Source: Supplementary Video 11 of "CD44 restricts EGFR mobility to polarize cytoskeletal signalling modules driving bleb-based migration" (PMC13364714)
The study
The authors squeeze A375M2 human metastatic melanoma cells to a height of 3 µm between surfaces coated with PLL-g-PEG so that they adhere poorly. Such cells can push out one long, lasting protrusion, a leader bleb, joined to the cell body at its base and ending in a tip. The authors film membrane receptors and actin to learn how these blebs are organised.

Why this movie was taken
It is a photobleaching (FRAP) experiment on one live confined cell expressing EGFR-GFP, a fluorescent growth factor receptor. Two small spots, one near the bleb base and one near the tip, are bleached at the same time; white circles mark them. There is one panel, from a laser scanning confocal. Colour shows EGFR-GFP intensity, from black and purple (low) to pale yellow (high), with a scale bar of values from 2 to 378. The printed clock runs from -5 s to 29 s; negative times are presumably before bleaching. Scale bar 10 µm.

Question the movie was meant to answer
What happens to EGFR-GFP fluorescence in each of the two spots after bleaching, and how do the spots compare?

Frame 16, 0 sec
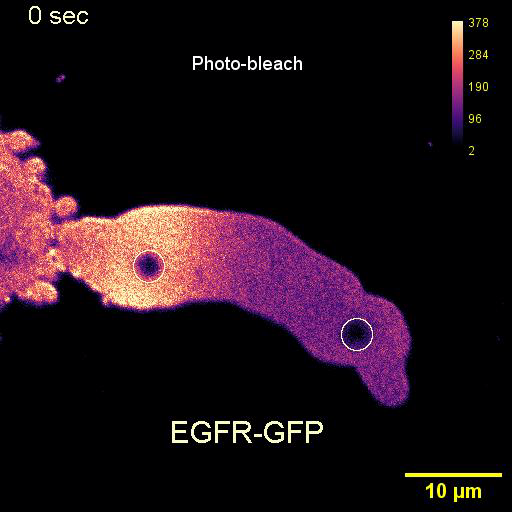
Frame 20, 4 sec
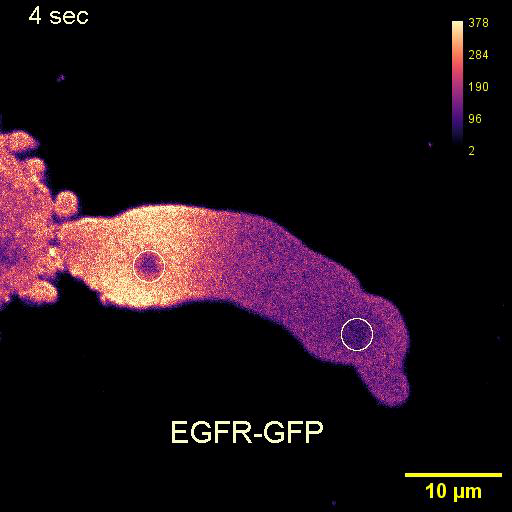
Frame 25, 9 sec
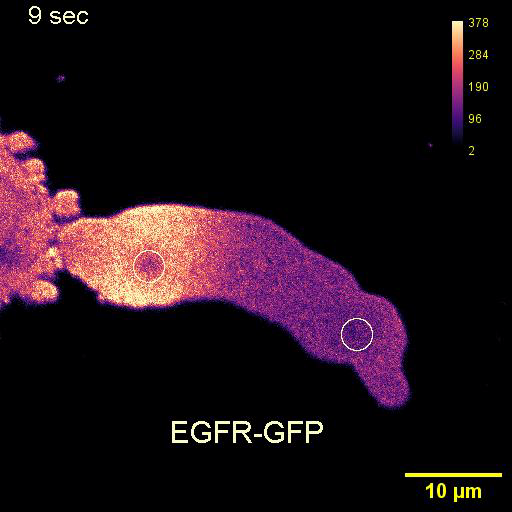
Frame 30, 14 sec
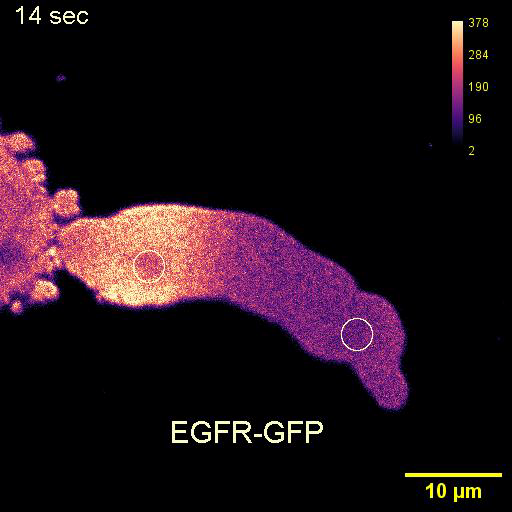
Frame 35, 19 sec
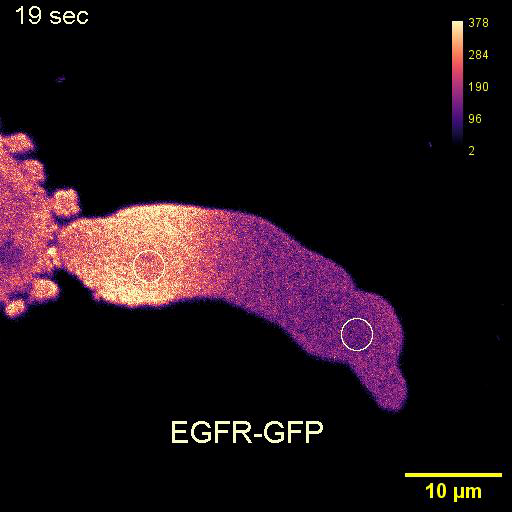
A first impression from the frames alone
Receptors are slowed at the base but not dragged, so the retaining element may not flow with the edge features. Frames: bumps and shoulders on the bleb edges creep 1.2-1.6 µm toward the neck in 28 s, while the bleached hole shifts no more than about 0.1 µm along the bleb in its first 14 s and the EGFR fall-off stays in place. Inference: if about two-thirds of base receptors were bound at any time to cortex moving at the edge-feature speed (about 0.05 µm/s), the hole should drift about 0.5 µm in 14 s, which should be detectable. So the retaining structure may be nearly stationary (a membrane-linked skeleton or transmembrane protein picket that slips on flowing actin), binding may be much weaker than assumed, or the edge bumps may not report cortex next to the flat membrane.

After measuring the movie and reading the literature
Bleached receptor patch stays put despite edge drift
In one squeezed melanoma cell, bumps on the edge of a long bleb drift back towards the cell body at about 0.05 µm per second while a bleached patch of EGF receptor near the bleb base hardly moves along the bleb, but actin was not imaged in that cell and forward membrane flow could cancel a rearward pull, so this does not show that the structure holding the receptors is stationary.

The decisive test is missing: no movie shows actin, CD44 or bulk membrane in a cell whose EGFR base spot is bleached. What follows is seen in few cells, and the mechanism is inferred.

Leader blebs carry actin cortex from tip to neck. EGFR is concentrated near the base and recovers slowly there. If it is slowed by binding to flowing cortex, a bleached patch should be carried neckward. The first reader noticed that it is not.

In this one cell, 13 of 18 edge windows travel neckward at 0.04-0.056 µm/s; five do not. The cell body is still. The bleached hole stays within 0.05 µm of the spot centre along the bleb for 9 s, then edges about 0.1 µm tipward. Drift over 14 s was +0.002 to +0.012 µm/s in 6 of 6 fits, and synthetic holes given the predicted -0.033 µm/s were recovered, so drag of that size is absent here. The hole also moves sideways by a similar or larger amount.

No rearward drift appears in 2 of 2 other control bleaches: the Video 9 stripe moves tipward and the Video 12 control spot stays put within error. In the Video 8 control cell the EGFR fall-off is fixed while F-actin passes at about 0.1 µm/s. Whether edge bumps report cortex remains weakly tested: 2 of 9 receptor-channel edge windows there moved at actin speed, with sub-pixel relief.

The step to a stationary retaining structure is not shown. The reader's sum lets unbound receptors drift nowhere, but the paper finds bulk membrane flowing tipward, CAAX at about 0.14 µm/s. With two-thirds bound to cortex at -0.05 µm/s, net drift would be about +0.013 µm/s, near the measurement (inference, using speeds from other cells). A still hole can mean weak coupling, balance or a still scaffold. The unchanged gradient under jasplakinolide favours weak coupling.

The core result is in the paper: actin flows rearward, EGFR stripes move slowly forward (n=21), and the model assumes weak interaction with flowing actin. Fig. 5 plots this spot experiment only as recovery. Open is how pickets linked to actin through ezrin corral receptors without carrying them. A CD44-spectrin fence is known in endothelium.

Imaging F-actin and membrane with bleached CD44 at the base would decide: CD44 moving with actin supports balance or leaky pickets; CD44 still supports slip.

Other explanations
1. Balance of forward membrane flow and rearward drag (about 30%). CAAX moves tipward at about 0.14 µm/s (read from Fig. 4h). With two-thirds bound and cortex at -0.05 µm/s, net drift is 0.33×0.14 - 0.67×0.05 = about +0.013 µm/s, close to the measured +0.002 to +0.012. The first reader left this out. Against: the CAAX speed comes from other cells and my own CAAX fit failed; at a cortex speed of -0.1 µm/s the sum turns rearward above about 58% bound.

2. Stationary retaining structure, such as spectrin or slipping pickets (about 10%). For: still hole and fixed fall-off. Against: nothing of the kind is imaged, and F-actin near the base moves in Video 8.

3. Edge bumps do not report cortex next to the flat membrane (about 10%). Not excluded. In Video 8 the EGFR-channel edge moved at actin-like speed (-0.09 to -0.15 µm/s) in only 2 of 9 windows, with relief below one pixel; 3 of 9 read zero and the rest were poor or mixed. The actin-channel edge is itself an actin signal, so it is not an independent test. Main-movie bumps also move at about half the actin speed seen in Video 8.

4. Apparent tipward shift from refilling in a density gradient (about 5% as the main cause); it may add a few nm/s here and in Video 9.

5. Stage drift or a splice: excluded.

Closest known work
Nearest, opened: PMC13364714 (source). Same: EGFR near the base is not carried by rearward actin flow and moves slowly forward, by stripe FRAP. Differs: no spot drift, no edge features. Left as new: only the same-cell comparison of one still hole with moving edge bumps, and the unanswered question of whether pickets slip.
PMC7548125 (opened, passages): CD44-spectrin fence slows bystander selectins in endothelium; no cortical flow.
PMC10238861 (opened, passages): PAR proteins in C. elegans do move with cortex, measured as a coupling coefficient; opposite outcome.
PMC12849310 (not opened, search extract): detached Dictyostelium show robust actomyosin flow while membrane components do not move.
PMC8253594 (not opened, search extract): fast cortical actin flow in leader blebs; no receptors mentioned.

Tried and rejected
Tip hole: not fittable after about 4 s. CD44-knockdown spot: x +0.059±0.013, y +0.049±0.015 µm/s, roughly tipward, but the fit had failed by 12 s within that window, so not used as evidence either way. CAAX stripe: fits unstable. Scale-free fall-off: too noisy. Lower-edge fall-off slice: failed because the moving edge enters it. Video 8 EGFR edge windows at x=300, 350 and 450: zero speed, with fixed vertical lines in the kymograph, perhaps label text; cause unproven. Video 10 was not opened; Video 7 was opened twice. No calls remain, so Fig. 6 and edge tracking in Videos 9 and 12 could not be added.

